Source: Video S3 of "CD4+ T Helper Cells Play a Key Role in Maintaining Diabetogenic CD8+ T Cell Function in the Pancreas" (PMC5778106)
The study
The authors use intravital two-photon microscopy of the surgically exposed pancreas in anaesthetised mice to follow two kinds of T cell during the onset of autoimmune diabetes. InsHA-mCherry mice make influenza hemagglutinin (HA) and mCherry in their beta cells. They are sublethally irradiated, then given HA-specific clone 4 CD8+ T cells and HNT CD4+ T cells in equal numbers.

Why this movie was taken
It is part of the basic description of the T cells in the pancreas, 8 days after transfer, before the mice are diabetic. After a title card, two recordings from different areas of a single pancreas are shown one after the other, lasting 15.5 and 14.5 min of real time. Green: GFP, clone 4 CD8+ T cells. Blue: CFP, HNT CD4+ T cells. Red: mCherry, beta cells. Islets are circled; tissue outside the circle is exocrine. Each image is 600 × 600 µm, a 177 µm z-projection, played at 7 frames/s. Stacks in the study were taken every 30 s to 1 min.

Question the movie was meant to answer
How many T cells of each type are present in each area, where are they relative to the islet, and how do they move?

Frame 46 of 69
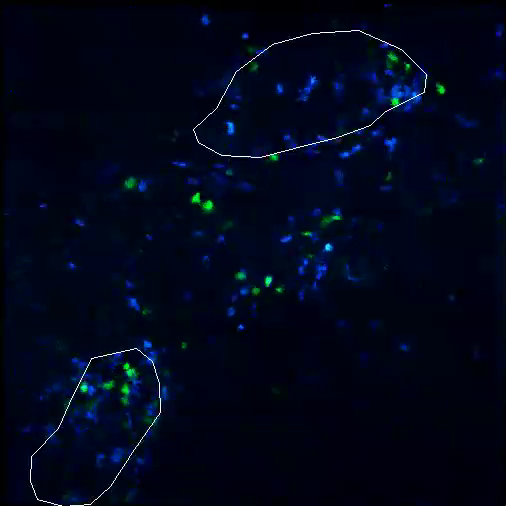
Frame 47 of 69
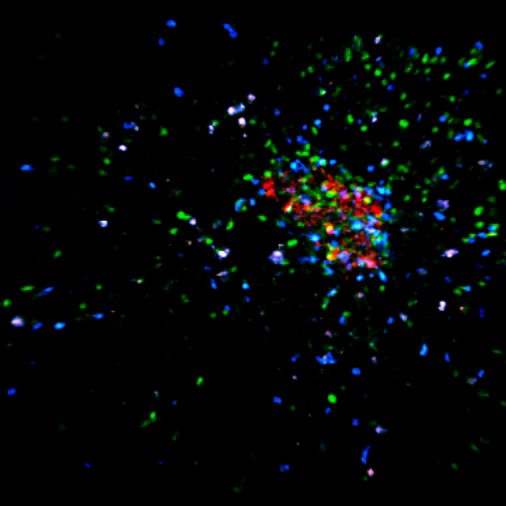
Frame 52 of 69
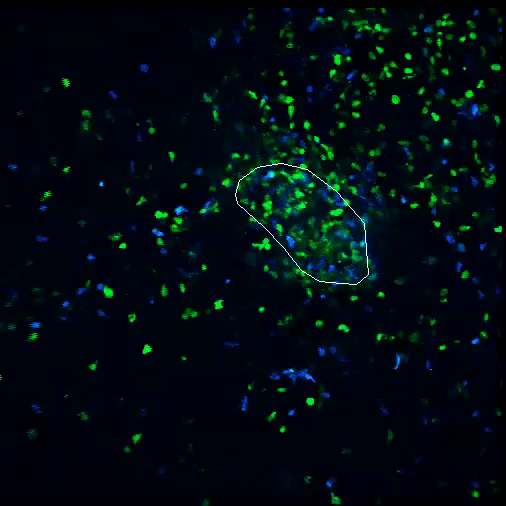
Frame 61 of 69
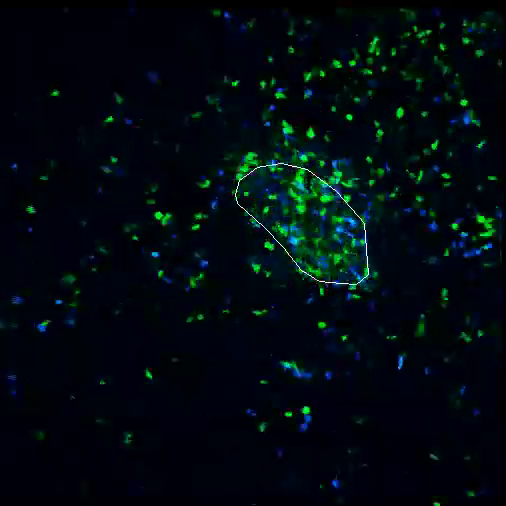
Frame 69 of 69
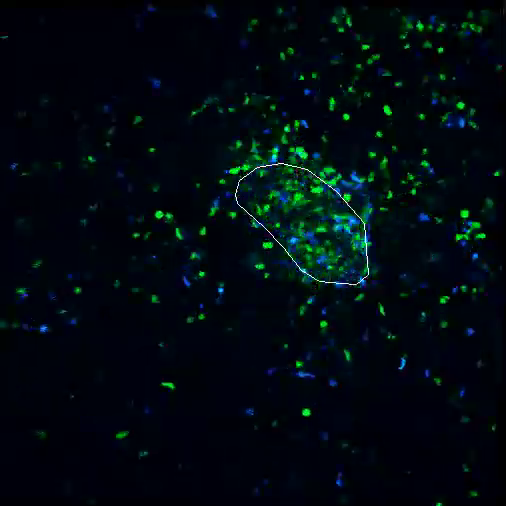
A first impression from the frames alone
CD4+ cells hold their places while the CD8+ pattern around them turns over. Seen: several CFP patches along the flanks and at one pole stay put from frame 57 to 69, while the GFP pattern between them changes within about five stacks. Both cell types share the same tissue, so drift alone cannot explain it. Known: CD4+ cells need MHC class II presenters, while CD8+ cells can read beta cells directly. Inference: a few fixed presenting cells anchor CD4+ cells, while CD8+ cells move among many possible targets. It is also the reverse of the first area, where CD8+ cells in the islets are mostly arrested. Crowding may exaggerate CD8+ change.

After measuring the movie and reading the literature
Few CD4 sites stay fixed in one islet
In one of five mouse islets examined, the CD4+ T-cell signal held its pattern longer than the CD8+ signal, but this came from about four bright clumps at the lower end, some CD8+ spots stayed fixed too, and the count of fixed spots does not firmly separate the two cell types.

The deciding tests cannot be run. Arrest needs three-dimensional tracks, and anchoring needs labelled presenting cells; the movie is a projection with neither. The count that can be made is borderline: 8 of 14 CD4+ spots and 5 of 22 CD8+ spots stayed fixed (p=0.07), and across four brightness thresholds p runs from 0.035 to 0.18.

What is seen is narrower than the first reading. Inside this islet the CFP pattern outlasts the GFP pattern, with a correlation at five frames of 0.66 against 0.43; equalising brightness reduces the gap to 0.57 against 0.49. Shared drift is at most about two pixels. Compression is not freezing the blue patches, which are redrawn as often as other CFP signal. Denser packing alone did not reproduce the gap in an overlay test, which cannot imitate overlap in depth.

The gap lies in the lower half (0.75 against 0.38) and is absent in the upper half (0.42 against 0.46). About four bright CFP patches carry it: masking them gives 0.41 for both. Those patches were chosen because they were steady. Removing each channel's own steadiest sites is fairer, and closes the gap gradually, to 0.42 against 0.39 after five. The patches are larger than the median cell outside, which fits small CD4+ groups, but trapped or autofluorescent material is not excluded.

It is clear in one islet of five. The first-area islets show equal correlations, but hold too few CD8+ spots to compare, so 'the reverse of the first area' is unsupported. Video 1 leans the same way by correlation but not by count, and Video 2 leans the opposite way.

The paper says both types behave alike within islets, with arrest above 80%, and that MHC class II blockade releases CD4+ cells there (Fig. 3D). In Video 6 my measure falls for CFP, 0.57 to 0.32, and less for GFP, 0.47 to 0.35. The same group later found islet CD8+ cells confined, and a review reports that CD4+ arrest declines as infiltration advances; both run against a general rule.

The modest reading is a few lasting CD4+ foci at one end of one islet, consistent with the paper's mechanism but not a test of it. Tracks split by islet and infiltration grade, with CD11c+ cells labelled, would decide.

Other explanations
1. Small-number chance: a few bright steady CFP spots in one islet with no real difference between the types (about 20%). For: p=0.035-0.18, 1 of 5 islets, patches chosen after the fact. Against: chance alignment gives only about 0.4-0.7 fixed sites, so the fixity itself is real; only the contrast is in doubt.
2. Crowding and projection overlap lower GFP persistence (about 15% as main cause; some contribution likely). For: GFP covers 47% of the islet, CFP 29%; rank equalisation narrows the gap. Against: CFP overlaid on its 180-degree copy to 47% coverage keeps 0.57 vs 0.44 for GFP in the same mask. This overlay cannot copy overlap in depth, and in the central common mask the GFP-CFP gap is small anyway (0.46 vs 0.57 at lag 5, 0.47 vs 0.46 at lag 8).
3. Static non-T-cell blue signal: autofluorescence or phagocytosed CFP (about 12%). For: pale bodies near the islet in frame 47, stationary pale material in Videos 1 and 2. Against: centroid steps 0.3-0.8 px per frame, changing shape. Frame 47 may not be registered, so it does not settle this.
4. Codec, local tissue shift or focus (about 3%). Against: chroma update rate equal, drift shared.
5. A general rule that CD4+ cells hold and CD8+ cells move inside severe islets: not supported; only one severe islet was available, and its upper half shows no difference.

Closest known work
Nearest: PMC5778106 (source, opened): MHC-II-dependent CD4+ arrest, including in islets; pooled islet arrest equal for both types. Left as new: only that, in one islet, the CD4+ persistence is concentrated in about four foci at the lower end.
PMC5990596 (same model, opened): in islets CD8+ motion fits confinement and CD4+ a sub-diffusive walk, against a general 'CD4+ fixed, CD8+ mobile' rule.
PMC4983548 (review, opened at passages): cites Lindsay et al., islet-specific CD4+ cells arrest on presenting cells more in early than late infiltration; that also sits poorly with this severe islet. Original not opened.
PMC6365440 (opened at passages): CD4+ BDC-2.5 cells arrest in islet vessels next to CD11c+ cells; no CD8+ comparison in those passages.
PMC12759086 (opened at passages): MHC-II/CXCL10 niches gathering CD4+ cells in skin; different tissue.

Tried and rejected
Whole-islet drift (0-2 px, shared). Frozen frames and saturation. Codec chroma persistence (equal update rate). Crowding as sole cause (overlay; approximate). Difference throughout the islet (absent in the upper half). A check discarded: NaNs in the later tests; redone in a check. A check's automatic masks failed and a check masked only one first-area islet; hand-drawn regions used in checks. Could not be run: 3D tracks (projections only), calcium, labelled presenting cells, MHC-II blockade in a marked islet. Frame interval uncertain: 18 frames for a stated 14.5 min means about 50 s each, or a shortened clip, so speeds are not given and persistence across movies is compared only between the two colours within a movie.

